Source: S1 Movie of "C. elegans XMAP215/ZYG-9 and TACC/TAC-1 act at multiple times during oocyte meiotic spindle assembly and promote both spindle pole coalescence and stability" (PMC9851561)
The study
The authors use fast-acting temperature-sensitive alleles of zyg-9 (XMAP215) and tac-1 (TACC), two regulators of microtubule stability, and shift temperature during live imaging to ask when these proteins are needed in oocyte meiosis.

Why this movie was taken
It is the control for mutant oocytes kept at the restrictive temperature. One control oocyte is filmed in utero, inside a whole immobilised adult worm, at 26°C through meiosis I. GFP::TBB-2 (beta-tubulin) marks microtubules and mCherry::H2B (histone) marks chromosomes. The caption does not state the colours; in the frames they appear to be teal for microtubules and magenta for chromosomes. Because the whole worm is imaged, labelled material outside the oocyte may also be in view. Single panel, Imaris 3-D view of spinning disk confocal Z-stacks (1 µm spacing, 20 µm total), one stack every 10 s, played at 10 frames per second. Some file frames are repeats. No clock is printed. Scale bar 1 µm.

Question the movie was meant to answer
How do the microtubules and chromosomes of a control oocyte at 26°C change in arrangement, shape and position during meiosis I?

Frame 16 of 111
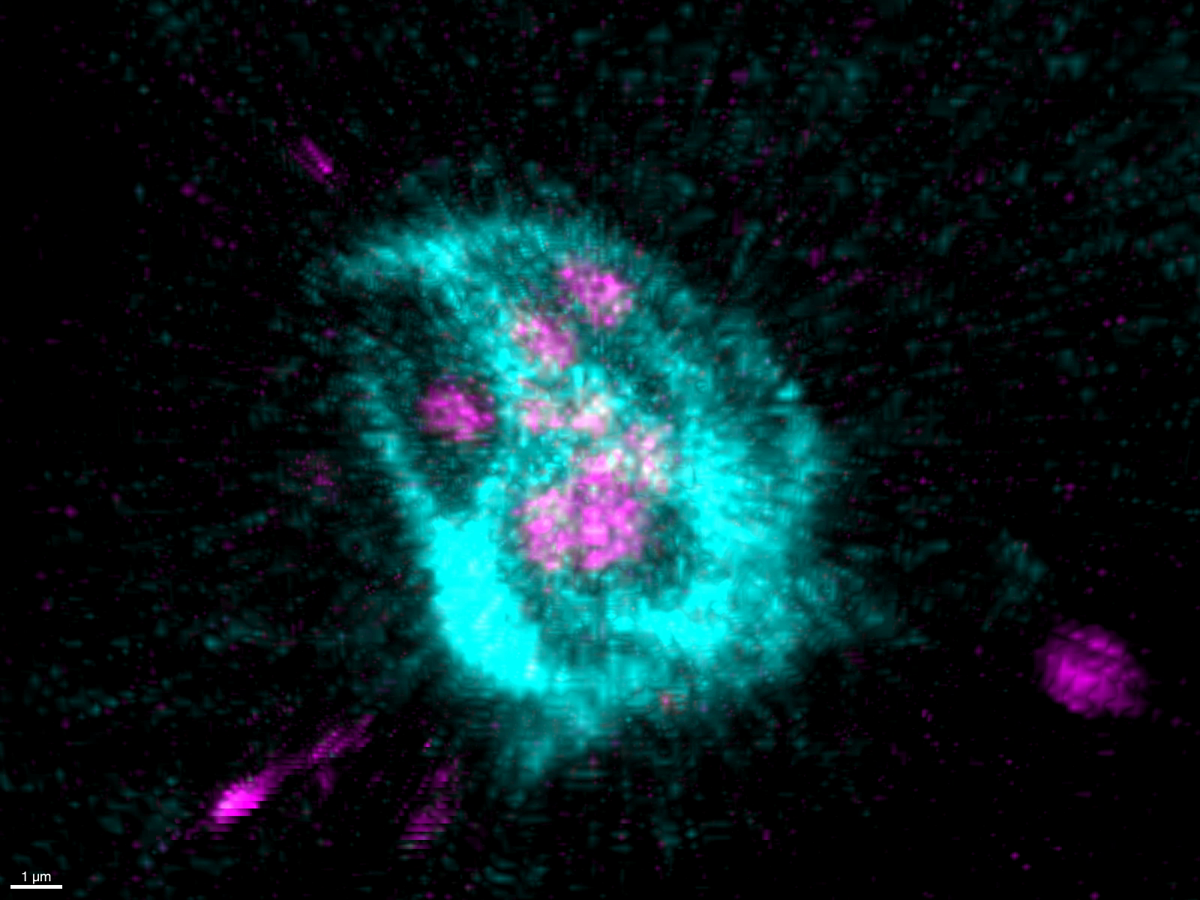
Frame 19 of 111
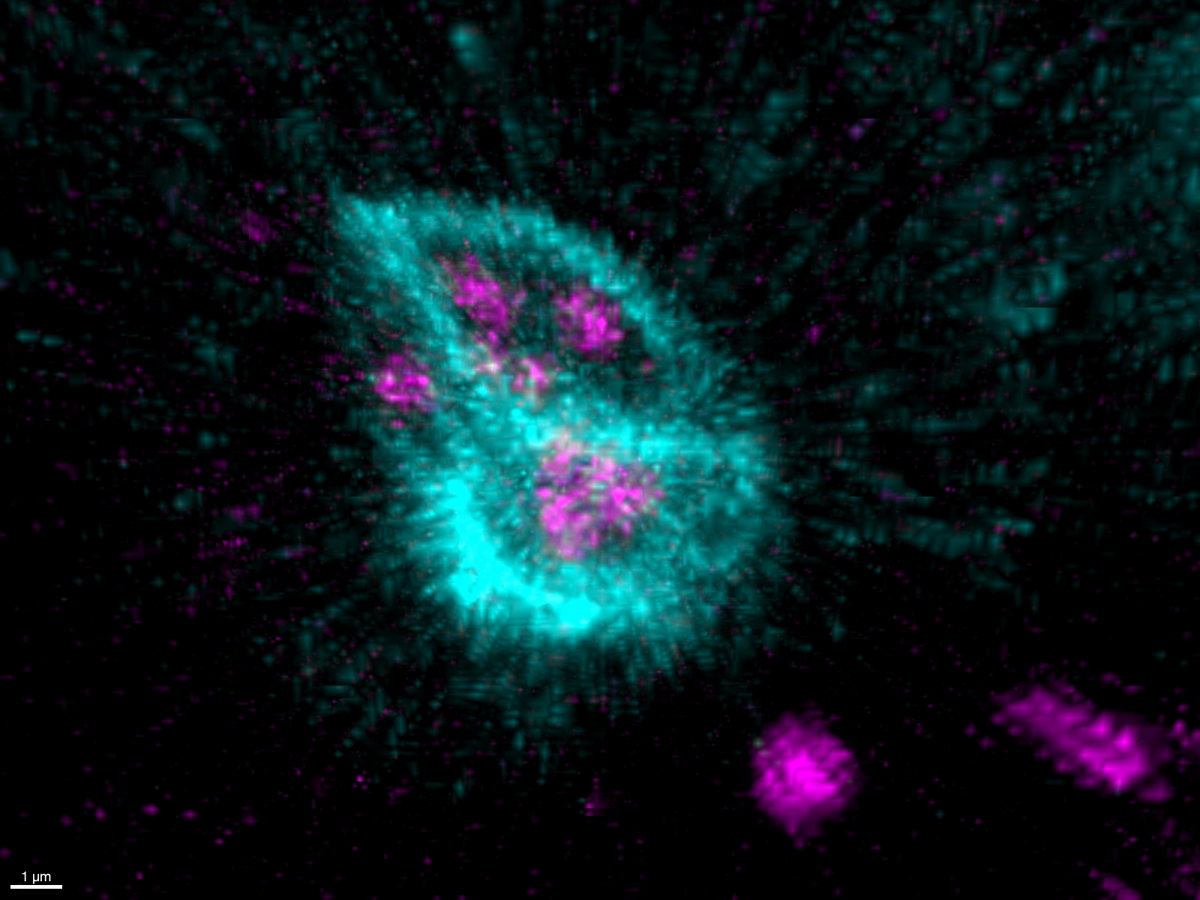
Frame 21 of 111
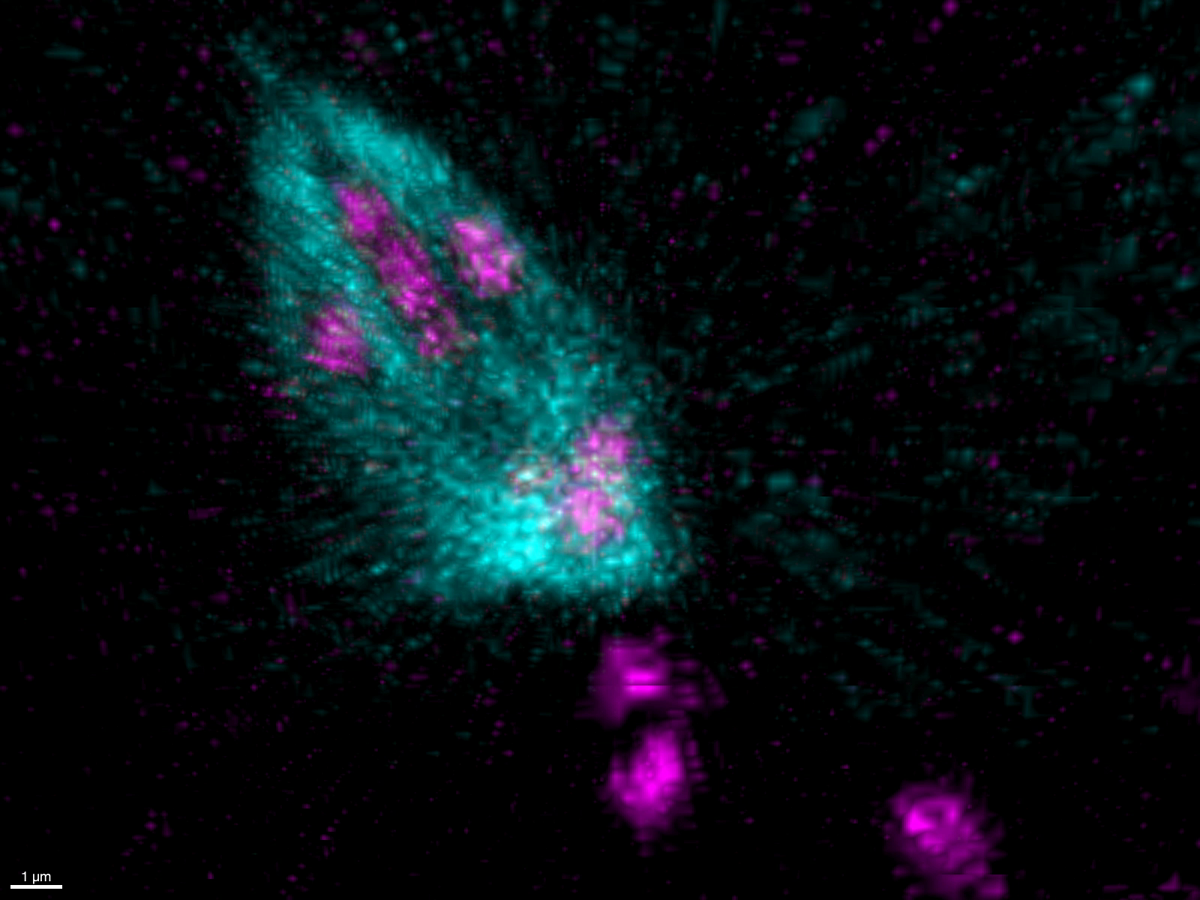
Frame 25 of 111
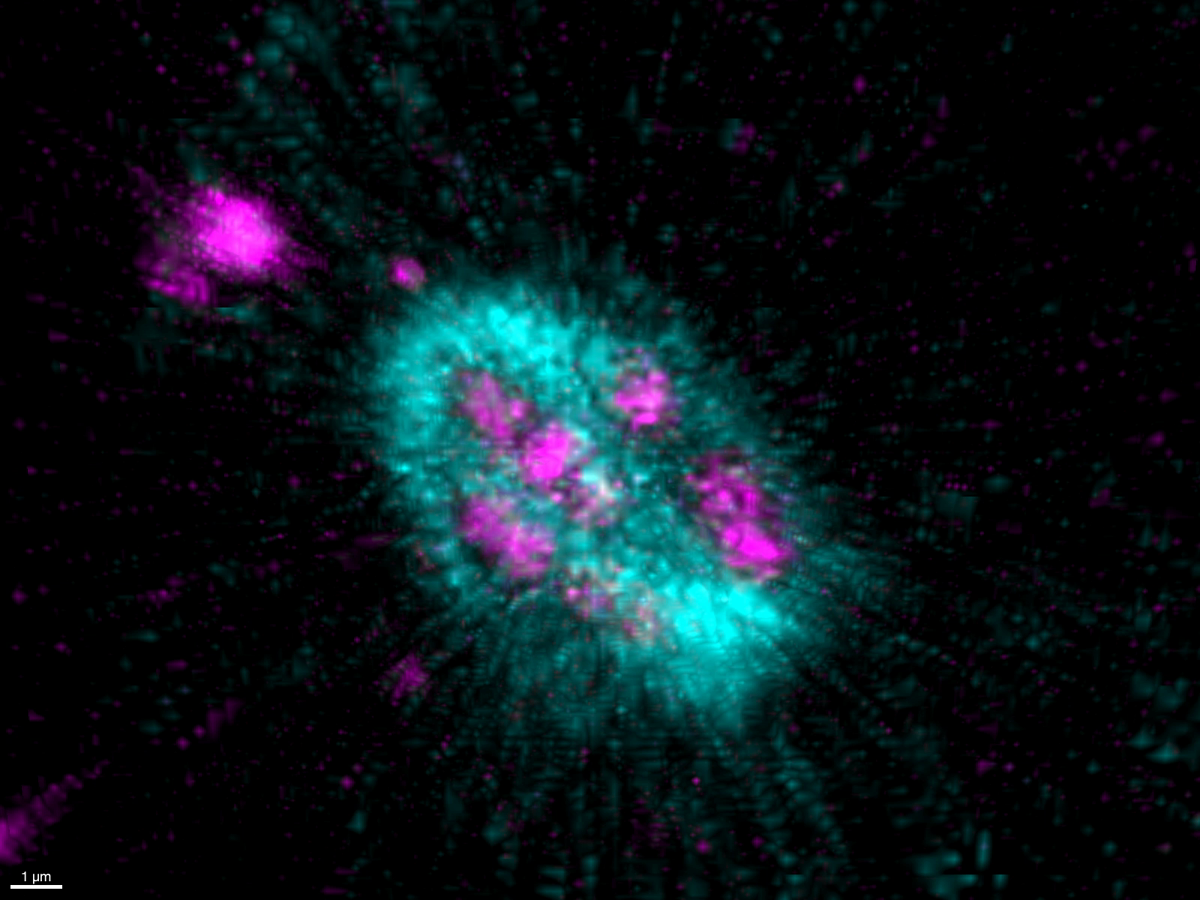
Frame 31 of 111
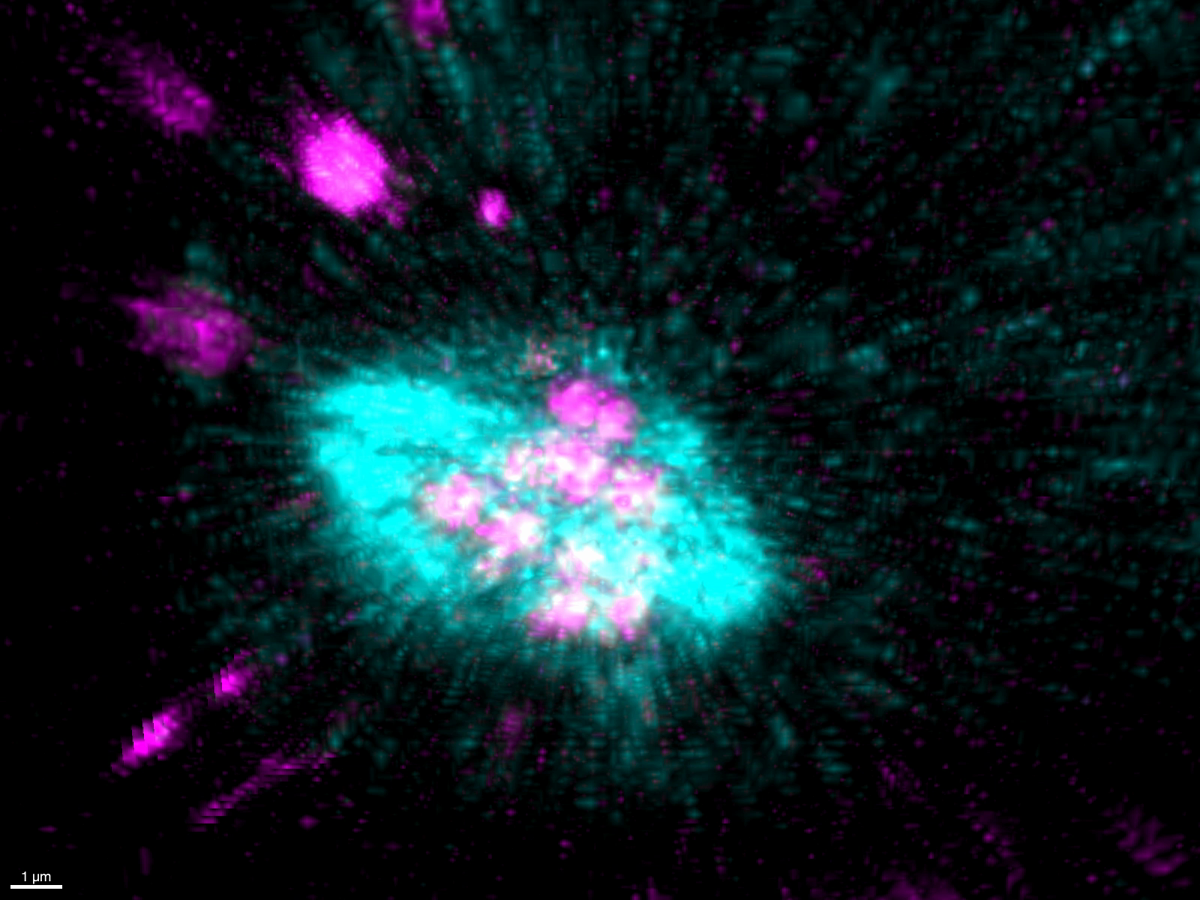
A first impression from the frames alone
The spindle axis appears close to the direction in which the cage was stretched. Seen: the cage is drawn out along one direction (frames 16-23), rebounds to an ellipsoid elongated in nearly the same direction (25), and the first broad opposed ends appear near that axis (29-31). Inference: mechanical elongation of the cage during ovulation may bias where acentrosomal microtubules gather into poles. The notes treat the squeeze only as a disturbance. A shared cause, such as the long axis of the whole oocyte, or a common tilt in depth could give the same coincidence. This is one oocyte.

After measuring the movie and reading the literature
Squeezed egg's early spindle roughly follows the stretch
In four of four control worm eggs measured, the early microtubule array stayed within about 15 degrees of the direction in which it had been drawn out for some 40 seconds, but that depends on which frame is taken as the stretch, the direction later drifted, and nothing here shows that the stretch sets the spindle axis.

What cannot be tested comes first. Whether stretching sets the spindle axis needs 3-D angles, a marked ovulation, an oocyte outline and unsqueezed oocytes. These movies have none of them. The causal claim is therefore open.

During ovulation a C. elegans oocyte is pushed into the spermatheca while its microtubule cage is becoming a spindle. In the main movie the cage is drawn out at frames 19-24, with axis near 126 degrees and aspect ratio up to 2.4. It rebounds at 130-134 degrees. It is then 16 degrees away at frame 28, 27-29 at frames 30-31 and 31-41 at frames 34-40, before returning at frames 55-59. An external pair of bodies turned by only about 15 degrees, so the view did not rotate with it. The reported closeness is good at the start of the stated window and loose at its end.

I compared all four control movies, starting each at its widest stretch. Four of four were within 15 degrees four stacks later, three of four within 20 after ten, and four of four within 25 after twenty. By twenty-five stacks two of four were more than 40 away. Simple persistence predicts early agreement, since the axis changes little between stacks. But the stretch direction was kept better than directions taken later: median change 19 against 41 degrees at twenty stacks. That goes against persistence alone and against my earlier wording that the axis generally turns away. It is not strong: four oocytes, later comparison stages that rotate for other reasons, and a result that changes with the start frame (S3 gives 61 rather than 16 degrees, S13 about 50 rather than 8).

ASPM-1 foci lie near the ends of the drawn-out array in two of two ASPM-1 controls, as a bias would predict; a stretched array would also carry foci there passively. In the published S3 Fig, two of three 26-degree controls show an elongated array and then a visibly turned metaphase axis. zyg-9 movies have no dated squeeze and do not bear on this.

The paper uses ovulation only as a time mark, and Figs 1, 2, 4, S3, S5, S6 and S7 plot no cage axis. The nearest paper opened treats spermathecal passage as motion to be imaged through.

Seen: stretch, early alignment in four controls, later drift. Untested: that ovulation causes the stretch, and that the stretch guides poles. Persistence of a deformed mass is still the best explanation; shared anatomy, frame choice and a real mechanical bias all remain open.

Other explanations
(1) Mechanical bias of pole gathering by the stretch, about 15%. For: a check as above; ASPM-1 foci lie near the ends of the drawn-out array in 2 of 2 ASPM-1 controls. Against: main movie +31 to +41 during f34-40; S13 and S16 54 and 43 degrees away at 25 stacks; start-frame dependence. By eye, in 2 of 3 control rows of S3 Fig E an elongated multipolar array at 170-180 s is followed by a metaphase axis visibly turned, by some 35-50 degrees; in S6 Fig D one row turns clearly and one hardly. Those elongated frames are not known to be the squeeze.
(2) Shared cause such as oocyte long axis, spermathecal tube or flattening, about 15%. It would also explain better retention. Untestable without an outline.
(3) Projection coincidence or frame choice, about 10%. One random in-plane axis lies within 30 degrees one time in three; four within 25 would be rare for independent random axes, but these are continuous tracks with chosen starts.
(4) Camera rotation or segmentation: unlikely.
(5) Whole-oocyte rotation hiding a lasting material memory: not excluded; it would weaken the case against (1).

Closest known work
Nearest opened: PMC10329006 (passages): in utero 4D tracking of poles and chromosomes in C. elegans meiosis I. Same stage; mentions fast movement during passage through the spermatheca and that early prometaphase has no clear axis. Differs: passage is treated as a source of blur; no comparison of stretch and spindle axis in the passages read. Left as new: only the measured projected alignment in four controls, with no cause.
PMC7328010 (word search): cage and pole coalescence; no hits for ovulation, spermatheca, stretch, squeeze or distortion.
PMC11042349 (word search): ovulation only as a time mark.
PMC7340503 (passages): oocytes pinched at spermathecal valves in pezo-1 mutants; no spindle axis in passages read.
Abstracts only: PMC11165716, PMC4169662 and PMC3248423, mechanical orientation of mitotic spindles in other cells. The search made seven queries and covers open papers only.

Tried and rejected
First segmentation of S13 and S16 picked fragments of dim ASPM-1 signal; replaced. Chromosome-cloud axis too round after f25. S3 f24 is clipped at the volume edge, so f25 and f32 were both tried as starts and disagree. zyg-9 movies: axis wanders through near-round forms, but no dated squeeze, so neither for nor against. My first report said the axis turns away by 30-45 degrees in general; a check shows that by ten stacks this is true in 1 of 4, and the statement is withdrawn.

